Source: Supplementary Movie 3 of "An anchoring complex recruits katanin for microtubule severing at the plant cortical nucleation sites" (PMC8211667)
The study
The authors use live confocal imaging of Arabidopsis thaliana cells, in wild type and mutants, to study proteins called Msd1 and Wdr8 and their relation to the microtubules lying under the cell surface (cortical microtubules). Plant cells have no centrosomes; most of their new cortical microtubules start from the sides of existing ones.

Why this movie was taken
It follows Wdr8 and microtubules together in a wild-type cotyledon pavement cell. Magenta is Wdr8-GFP, expressed from its native promoter; green is microtubules, labelled with mCherry-TUB6 (a tubulin). Single merged panel, one image every 2 s; the printed clock runs from -30 s to 86 s, with zero set by the authors at an event they chose. Scale bar 2 µm. Marks added by the authors: open and closed notched arrowheads mean Wdr8-GFP particle absent and present; yellow and white triangles mark the plus and minus ends of a daughter microtubule.

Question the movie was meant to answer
Where and when is Wdr8-GFP seen relative to the cortical microtubules, and how does this relate in time to what the microtubules do?

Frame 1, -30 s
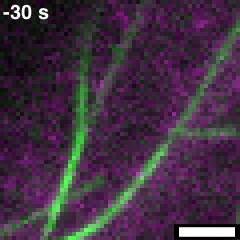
This is the cortical microtubule array of a cotyledon pavement cell, a thin layer of polymer held just under the plasma membrane that helps guide cellulose deposition and so cell shape. With no centrosome, the cell builds the array locally: from other work, γ-tubulin complexes, many recruited by augmin, dock on the side of a mother microtubule and start a daughter, either as a branch at roughly 40° or parallel to the mother (PMC10095862). The daughter's plus end grows away while its minus end stays at the nucleation site until it is released, often by katanin severing. In fission yeast and animal cells, Msd1 and Wdr8 relatives act together at microtubule-organizing centres, helping to anchor minus ends. The movie therefore asks whether Wdr8 visits nucleation sites, and whether it arrives before, with or after the daughter.

At present the mCherry-TUB6 signal shows two long, prominent microtubules, whose brighter stretches are probably bundles, plus several fainter ones. One faint microtubule meets the side of a long one at an oblique angle, as an earlier branch would, although its origin was not filmed. Wdr8-GFP is mostly a diffuse, grainy background, probably a cytosolic pool. One weak spot on a thin microtubule between the long ones stands slightly above it, but a single frame cannot tell it from noise.

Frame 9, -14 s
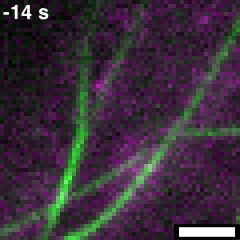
A growing plus end is extending through the gap between the two long microtubules. The tip of a faint microtubule advances about 2 µm in 16 s, roughly 7 µm/min, close to the mean plus-end rate reported for Arabidopsis cortical microtubules (PMC5443160), and nears the second long microtubule at a shallow angle. In other studies such shallow encounters often end in zippering into a bundle; that outcome is not visible yet. The microtubule lines up with a segment on the far side of the first long one, so it may be crossing rather than branching there. Wdr8-GFP forms no discrete particle at the advancing tip, only diffuse signal nearby, so it does not behave like a plus-end tracker.

One Wdr8-GFP spot persists at the same place on or beside the thin microtubule between the long ones, varying in strength but never clearly absent, so it is probably a real particle. It may mark a docked complex, but no daughter is visibly emerging from it.

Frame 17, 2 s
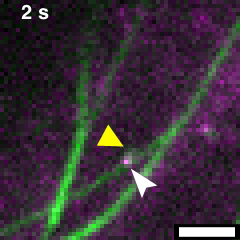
A Wdr8-GFP particle has docked on the side of the recently extended thin microtubule, and a daughter appears to be starting there. Signal gathers at this one fixed site from about -6 s, faint at first, and is a compact particle by 0 s. At 2 s a tiny patch of tubulin sits beside it, marked by the authors as the daughter's plus end. Detectable Wdr8 therefore precedes the visible daughter by 2 to 8 s, although a nascent polymer too short to resolve could already exist. The particle probably arrives with or after a γ-tubulin complex, which is not labelled here.

The mother's own tip has reached the second long microtubule and now merges with its flank, consistent with zippering. The oblique branch beyond that microtubule shrank back toward it between about -14 and -6 s, at close to 20 µm/min, a normal plus-end catastrophe speed that makes its far end the plus end. A spot containing both Wdr8-GFP and a little tubulin then appears on the path it had occupied, perhaps on a remnant or independently. The earlier spot on the other thin microtubule dims but stays in place, still without a visible daughter, so a spot alone does not predict nucleation.

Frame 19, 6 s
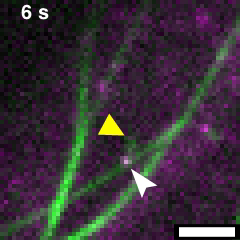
The daughter microtubule is now elongating as a branch from the mother's side, while Wdr8-GFP stays at its base. The marked plus end advances about 0.4 µm in 4 s, roughly 6 µm/min and within the normal cortical range, leaving a faint mCherry-TUB6 strand about 0.7 µm long. It diverges from the mother by roughly 40 to 45°, the usual geometry of augmin-dependent branching, and points forward, toward the mother's own growing end. This strengthens the earlier tentative reading of nucleation.

The Wdr8-GFP particle does not move as the tip leaves. Wdr8 therefore marks the nucleation site and the presumed minus end, probably within the complex holding the daughter to its mother. Its slight dimming at 6 s is no more than noise. Anchoring itself remains untested until the daughter detaches or Wdr8 leaves.

The Wdr8-GFP spot beyond the second long microtubule also stays in place, with faint tubulin beside it; this could be a remnant or another young microtubule.

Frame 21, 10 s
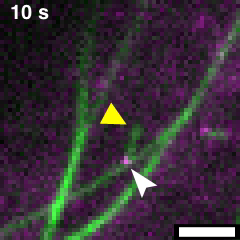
The daughter microtubule keeps polymerising from its plus end while Wdr8 stays at its base. The mCherry-TUB6 branch reaches about 1.2 µm, having added 0.4 to 0.5 µm in 4 s (roughly 6 to 8 µm/min), and still leaves the mother at about 40°. Because the Wdr8-GFP particle holds its position and all the new length appears on the far side, the presumed minus end is probably still held at the nucleation site, with no sign of severing or release. The particle is brighter again at 8 and 10 s, so Wdr8 was not being lost at 6 s.

Beyond the second long microtubule, the other Wdr8-GFP spot now sits at one end of a clearer tubulin strand, which has lengthened modestly to about 0.8 µm, away from the spot. This favours a second young microtubule with Wdr8 at its minus end over a passive remnant, although regrowth of a remnant remains possible. No mother is visible beneath it.

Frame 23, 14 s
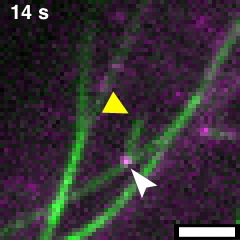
The daughter microtubule keeps growing from its plus end with Wdr8 still at its base. Its mCherry-TUB6 strand reaches about 1.5 µm, having added roughly 0.3 µm in 4 s (about 4 to 5 µm/min). That is slightly slower than before, but the difference is within a pixel or two. The Wdr8-GFP particle stays compact and fixed on the mother's side and the branch angle is unchanged, so the minus end is probably still tethered, about 12 s after the daughter first became visible.

The second young microtubule also lengthens, to about 1.1 µm, only at the end away from its Wdr8-GFP spot. This supports Wdr8 sitting at its minus end, although regrowth of a remnant is not excluded.

The brighter stretch of the second long microtubule has extended forward by about 0.6 µm since 10 s. The mother's plus end is probably growing along it after zippering, adding its tubulin to the bundle, which strengthens the earlier reading.

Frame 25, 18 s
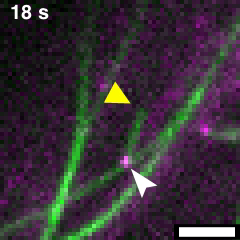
The daughter microtubule continues to polymerise at its plus end while Wdr8 stays at its base, now about 16 s after the branch first became visible. The mCherry-TUB6 strand reaches about 1.9 µm, having gained roughly 0.4 µm in 4 s (about 6 µm/min), so the slightly smaller gain in the previous interval was not the start of a slowdown. The compact Wdr8-GFP particle and the branch angle are unchanged, and the mother is still continuous through the site. The minus end is therefore probably still tethered. Wdr8 clearly outlasts initiation here, which fits a role beyond starting the daughter but does not prove anchoring.

The second young microtubule now extends out of view, so its growth can no longer be measured. Its Wdr8-GFP spot dims at 16 s and is bright again at 18 s at the same place, so this is not a departure.

The bright front along the second long microtubule advances only about 0.3 µm, still consistent with the mother's plus end growing within the bundle.

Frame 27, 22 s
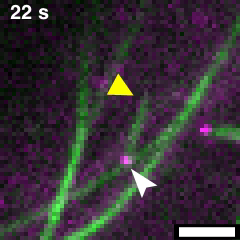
The daughter microtubule is still lengthening at its plus end while its presumed minus end stays with Wdr8 on the mother, about 20 s after the branch first became visible. Its mCherry-TUB6 strand now reaches about 2.3 to 2.5 µm, having added roughly 0.3 to 0.5 µm in 4 s (about 5 to 8 µm/min), so assembly has been fairly steady, with no pause or catastrophe visible. It is growing through open cortex and has met no other microtubule that could redirect it. The compact Wdr8-GFP particle holds its place and no comparable particle follows the tip, while the mother remains continuous through the site. In other work katanin frees daughters from such sites (PMC10095862); it has evidently not done so here yet.

A second polymer is now coming in along the second young microtubule. Its tubulin signal rises by about half at the edge of view between 16 and 20 s, and the brighter stretch spreads toward the Wdr8-marked near end, against the direction in which the young microtubule grew. This is probably a plus end from out of view, bundling antiparallel onto it. Wdr8-GFP stays at the near end meanwhile. The bright front in the long bundle advances about 0.5 µm, as expected if the mother's plus end is still growing.

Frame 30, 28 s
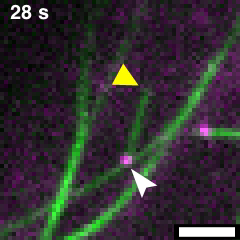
The daughter microtubule is still anchored at its Wdr8-marked base, now about 26 s after the branch became visible, but its plus end is growing more slowly. The mCherry-TUB6 strand reaches about 2.6 to 2.7 µm, a gain of roughly 0.2 to 0.4 µm in 6 s (about 2 to 4 µm/min, against 5 to 8 before). Because its faint tip is uncertain by a pixel or two, this could be a brief slowdown or measurement scatter. No obstacle is visible at the tip and there is no sustained shrinkage, so catastrophe has not occurred.

The Wdr8-GFP particle keeps its position and the branch angle stays near 40°. With growth still only at the far end and the mother unbroken, the minus end has probably not been severed or released.

At the second young microtubule the incoming polymer has now covered the whole visible strand, raising its tubulin signal by more than half by 24 to 26 s, and at 28 s faint tubulin first appears on the far side of the Wdr8 particle. The incoming plus end has therefore probably grown up to the near end and is passing it. Wdr8 persists there, so its arrival has not yet displaced the particle.

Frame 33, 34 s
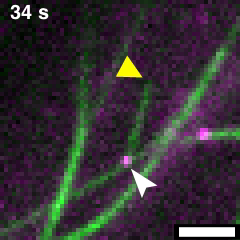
The daughter microtubule is still assembling, but slowly, while Wdr8 remains at its base about 32 s after the branch became visible. Its mCherry-TUB6 strand now reaches about 2.8 to 2.9 µm, having gained roughly 0.2 to 0.3 µm in 6 s (about 2 to 3 µm/min). A second slow interval makes a real slowdown more likely than scatter. The Wdr8-GFP particle and branch angle hold, so the minus end is probably still tethered. The mother's bright front along the second long microtubule has also stalled since about 30 s. Diffuse Wdr8-GFP signal has risen beside the bundle, probably cytosolic pool rather than recruitment.

The polymer that came in along the second young microtubule does not share this slowdown. It grows past the Wdr8-GFP particle across the bare gap and reaches the second long microtubule by about 32 to 34 s, roughly 7 µm/min. The new bridge is about as bright as one microtubule, while the strand beyond the particle is distinctly brighter, as expected if two polymers overlap only up to the young microtubule's near end. Its direction of growth makes the leading end the plus end. Wdr8 still marks the near end after being passed.

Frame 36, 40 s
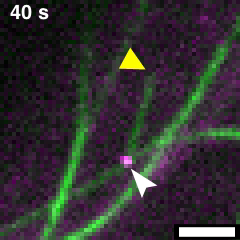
Wdr8 is now leaving the near end of the second young microtubule, while the marked daughter keeps its own Wdr8 about 38 s after it first became visible. At the neighbour, the Wdr8-GFP particle is still bright at 36 s, about half as strong at 38 s and absent at 40 s, roughly 10 s after the incoming plus end grew past it. So abrupt a loss, beside a daughter particle that does not fade, is not bleaching. The step in tubulin brightness that marks the young microtubule's near end stays where the particle was, so that end has not visibly shrunk or moved away. The loss may mark disassembly of the nucleation complex, perhaps helped by the passing polymer, though this is a guess.

The daughter's mCherry-TUB6 strand reaches about 3.1 to 3.2 µm, a gain of only about 0.3 µm in 6 s (roughly 3 µm/min), so its slow phase continues. Its base and branch angle hold, and its minus end is probably still tethered. The mother is continuous through the site. The Wdr8-GFP haze beside the bundle shifts along it within seconds, which favours drifting cytoplasm over recruitment.

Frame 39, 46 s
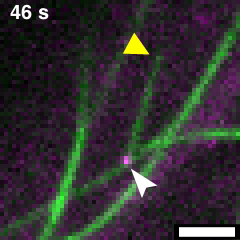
The daughter microtubule has resumed brisk plus-end growth while Wdr8 remains at its base, about 44 s after the branch became visible. The mCherry-TUB6 strand reaches about 3.8 µm, a gain of 0.6 to 0.7 µm in 6 s (roughly 6 to 7 µm/min), so the slow phase from about 22 to 40 s was temporary. The Wdr8-GFP particle looks slightly smaller at 46 s but is still distinct and has not moved, so one weaker frame does not show departure. The branch angle holds and the minus end is probably still tethered.

The second young microtubule still has no Wdr8-GFP particle at its near end, so the loss is real, and its near end has not retreated.

The incoming polymer has gone on through the bundle and is now growing along the mother, toward the branch site. Tubulin on the mother strengthens first next to the bundle, from about 38 s, and the brighter stretch spreads back toward the Wdr8 particle at ordinary plus-end speed. It therefore runs antiparallel to the mother. On the second long microtubule, well behind its junction with the mother, tubulin drops by about a quarter between 42 and 44 s and stays low, so one bundle member there has probably shrunk away.

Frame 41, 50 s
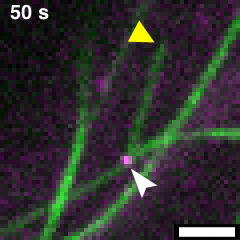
The daughter microtubule keeps polymerising briskly at its plus end while its presumed minus end stays tethered at Wdr8, about 48 s after the branch became visible. The mCherry-TUB6 strand reaches about 4.3 µm, a gain of roughly 0.4 to 0.5 µm in 4 s (6 to 7 µm/min), so the faster growth regained by 46 s is sustained. The Wdr8-GFP particle is larger and brighter again at 48 and 50 s and has not moved, so its weaker look at 46 s was flicker rather than the start of release. The base shows no gap or displacement.

The incoming polymer has almost reached the branch site. The brighter tubulin on the mother now extends from the bundle nearly to the Wdr8 particle, having covered the distance from the edge of view in about 30 s (6 to 7 µm/min), which fits one continuously growing plus end.

Wdr8 has not clearly returned to the second young microtubule's near end. The Wdr8-GFP spot on the thin microtubule beside the first long one, seen from the start of the movie and faint since about 32 s, is visible again at the same place, still without a new branch.

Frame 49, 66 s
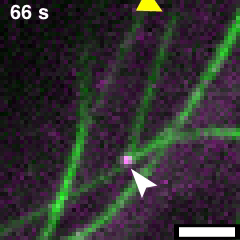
The daughter microtubule grows on and then slows, while Wdr8 holds its presumed minus end at the same point on the mother, about 64 s after the branch became visible. The mCherry-TUB6 strand lengthens from about 4.3 to 5.4 µm. Most of the gain comes by 60 s (roughly 6 µm/min); afterwards the plus end advances only about 0.2 µm, a slowdown that may be as temporary as the earlier one. The compact Wdr8-GFP particle and the base stay put, with no gap or displacement, so neither severing nor release is apparent. Wdr8 is thus retained through fast and slow growth, as expected of a component of the tether, though this remains correlation.

The incoming polymer reaches the branch site at about 52 to 54 s and then stops there. Tubulin on the bundle side of the Wdr8 particle stays about half again as bright as before, while the mother behind the particle remains at single-microtubule level through 66 s. The branch base may be blocking its path, or its plus end may simply have paused.

Along the second long microtubule another bright front enters from its far end after about 52 s and grows back toward the junction, so this bundle too gains an antiparallel polymer. The second young microtubule remains without a distinct Wdr8-GFP particle and its near end still holds. The weak spot on the thin microtubule beside the first long one persists without a branch.

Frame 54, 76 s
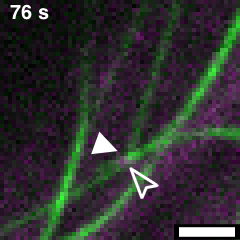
Wdr8 is now leaving the daughter's base, about 72 to 74 s after the branch became visible. The Wdr8-GFP particle is still compact and bright at 72 s, about half as strong at 74 s, and only a faint residue at 76 s, when the authors mark it absent. Such an abrupt loss after more than a minute of steady signal suggests dissociation rather than gradual bleaching. Wdr8 drops while the daughter's near end, which the authors now mark as its minus end, still lies at the branch site, with no resolvable gap. The tether may therefore be coming apart just before or as the minus end is released; katanin severing is a likely cause but is not labelled here.

The polymer that had stopped at the branch site moves past it at the same time. Tubulin spreads onto the mother just behind the site, on the daughter's side and slightly offset from the mother, from 72 to 74 s and clearly by 76 s. Whether it pushed through and disturbed the complex, or was let through when the complex broke down, cannot be told at 2 s intervals.

The daughter's plus end has meanwhile grown out of view by 70 s, so the slowdown near 66 s was temporary.

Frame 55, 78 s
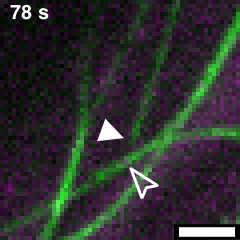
The daughter microtubule has now come free of its mother, within two frames of the fall in Wdr8. Its near end, which still touched the branch site at 76 s, is separated at 78 s by about 0.5 µm of cortex with little mCherry-TUB6 signal, and the authors move their minus-end mark outward to match. The last Wdr8-GFP residue at the old site falls to background, and no particle rides on the freed end, so Wdr8 is lost from the site rather than carried off. The order, Wdr8 loss and then visible detachment, fits breakdown of the tether, probably with katanin cutting the base. A cut too close to resolve could have come first.

The gap most likely reflects minus-end depolymerisation, though it is only one interval and faint tubulin blurs the end. The mother remains continuous. The second polymer, slightly offset from the mother at 76 s, now lies along it for about 1 µm behind the site. That is too far for 2 s of ordinary growth, so it had probably grown past earlier and has just drawn in alongside the mother.

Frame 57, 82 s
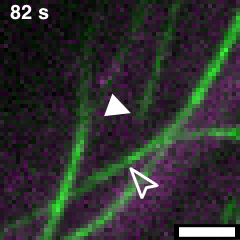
The daughter is now losing polymer from its freed minus end. The near end of the mCherry-TUB6 strand recedes from the branch site at both steps, about 0.4 to 0.5 µm each, opening the gap to roughly 1.5 µm by 82 s. The remaining strand keeps its line across the cortex, so depolymerisation is likelier than sliding of the whole microtubule, although no fixed mark on the lattice proves this. About 1 µm in 4 s (near 14 µm/min) is about ten times the average minus-end shrinkage measured in Arabidopsis cells, 1.4 µm/min (PMC5443160), so this is probably a rapid shrinkage phase without an end-protecting cap. With the plus end out of view, net length cannot be judged.

No Wdr8-GFP particle returns to the old site or appears on the retreating end. The mother remains continuous, and the second polymer keeps lengthening along it behind the site. At the second young microtubule the step from two polymers to one still lies where its Wdr8 was lost more than 40 s ago, so Wdr8 loss need not bring prompt minus-end retreat.

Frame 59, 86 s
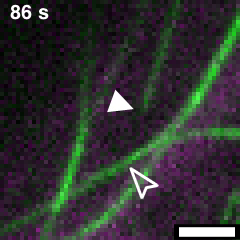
The daughter's freed minus end is still losing polymer, but more slowly. The near end of its mCherry-TUB6 strand recedes by only about 0.2 to 0.3 µm in 4 s (roughly 3 to 4 µm/min, against about 14 before). The faint tip is uncertain by a pixel or two, and the authors' minus-end mark does not move after 84 s, so the fast phase seems to have been brief and a pause is possible. Plus-end behaviour remains out of view.

Wdr8 does not return to the branch site or appear on the retreating end. Across this one event, Wdr8 appeared just before the visible daughter, stayed at its base for over 70 s, and left just before visible detachment. That timing fits a role in holding the minus end, but does not prove it.

The first long microtubule dims abruptly at 86 s on the side of its crossing with the mother away from the growing array, leaving faint tubulin. One bundle member may have shrunk back, although a single frame cannot settle this.

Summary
The cell builds cortical microtubules locally by starting daughters on the sides of existing polymers; from other work, γ-tubulin complexes do this and katanin frees the base. Here a mother microtubule extended from -30 s and met a second long microtubule by 2 s, apparently zippering along it. Wdr8-GFP gathered faintly at one site on the mother from about -6 s and was compact by 0 s. Daughter tubulin was first detectable at 2 s and grew as a roughly 40° branch, mostly at 4–8 µm/min with slower phases (about 3 µm/min from 22 to 40 s), leaving view by 70 s. Wdr8 stayed at the base until it halved at 74 s and was nearly gone at 76 s. At 78 s the daughter's near end had separated from the mother. It then retreated, quickly and later more slowly, leaving a gap of about 2 µm by 86 s. Meanwhile another plus end entered along a neighbouring young microtubule, crossed to the bundle and grew back along the mother to the branch site. Wdr8 probably belongs to a complex that holds the minus end, but γ-tubulin, augmin and katanin were not labelled.

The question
Wdr8-GFP was a fixed particle on the mother at the nucleation site, and stayed at the daughter's minus end rather than following its plus end. It appeared 2–8 s before visible daughter polymer, persisted through more than 70 s of growth (10, 34 and 66 s), and disappeared at 74–76 s, just before the gap visible at 78 s. The movie answers where and when clearly for this one daughter. It answers function only partly: the timing fits anchoring, but a correlation cannot show that losing Wdr8 causes release. In the paper's companion movie of an msd1a msd1b mutant (Supplementary Movie 4), a branch starts and stays attached for nearly 2 min with no Wdr8-GFP particle, so a visible particle is not strictly required for either in that one case. A review reports that the Msd1–Wdr8 complex both tethers the minus end and recruits katanin (PMC10095862), which would suit a particle that holds the base and is present until release. The 2 s interval and optical resolution leave room for a very short earlier polymer or an unresolved cut before Wdr8 left.

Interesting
First, the neighbouring young microtubule lost its Wdr8 particle between 36 and 40 s, yet its near end, seen as a step from two overlapping polymers to one, stayed in place to 86 s. Wdr8 loss need not bring prompt release or retreat; γ-tubulin may remain as a cap. Confidence is moderate, because the step relies on faint signal in a bundle; imaging Wdr8 with γ-tubulin where single microtubules are resolved would test this.

Second, the same incoming polymer met both Wdr8 sites. It grew past the neighbour's at about 28 s, some 10 s before Wdr8 was lost there. It reached the daughter's at about 52–54 s, stopped, and moved past at 72–76 s just as Wdr8 left. Its path is well supported; the link is speculative. A crossing polymer might disturb the complex or draw in katanin, which other work places at microtubule crossovers, or the base may have blocked it until release. Labelled katanin and plus ends, comparing sites with and without such an arrival, would help.

Third, the freed end retreated at about 14 µm/min, some ten times the average minus-end rate reported in Arabidopsis (PMC5443160), then slowed, without detectable Wdr8. It may start unprotected and later gain a stabiliser such as SPIRAL2, which binds new minus ends and limits their dynamics (PMC10756542). Retreat is fairly sure, assuming no sliding; the mechanism is a guess. Lattice photomarks and SPIRAL2 imaging or mutants would test both.

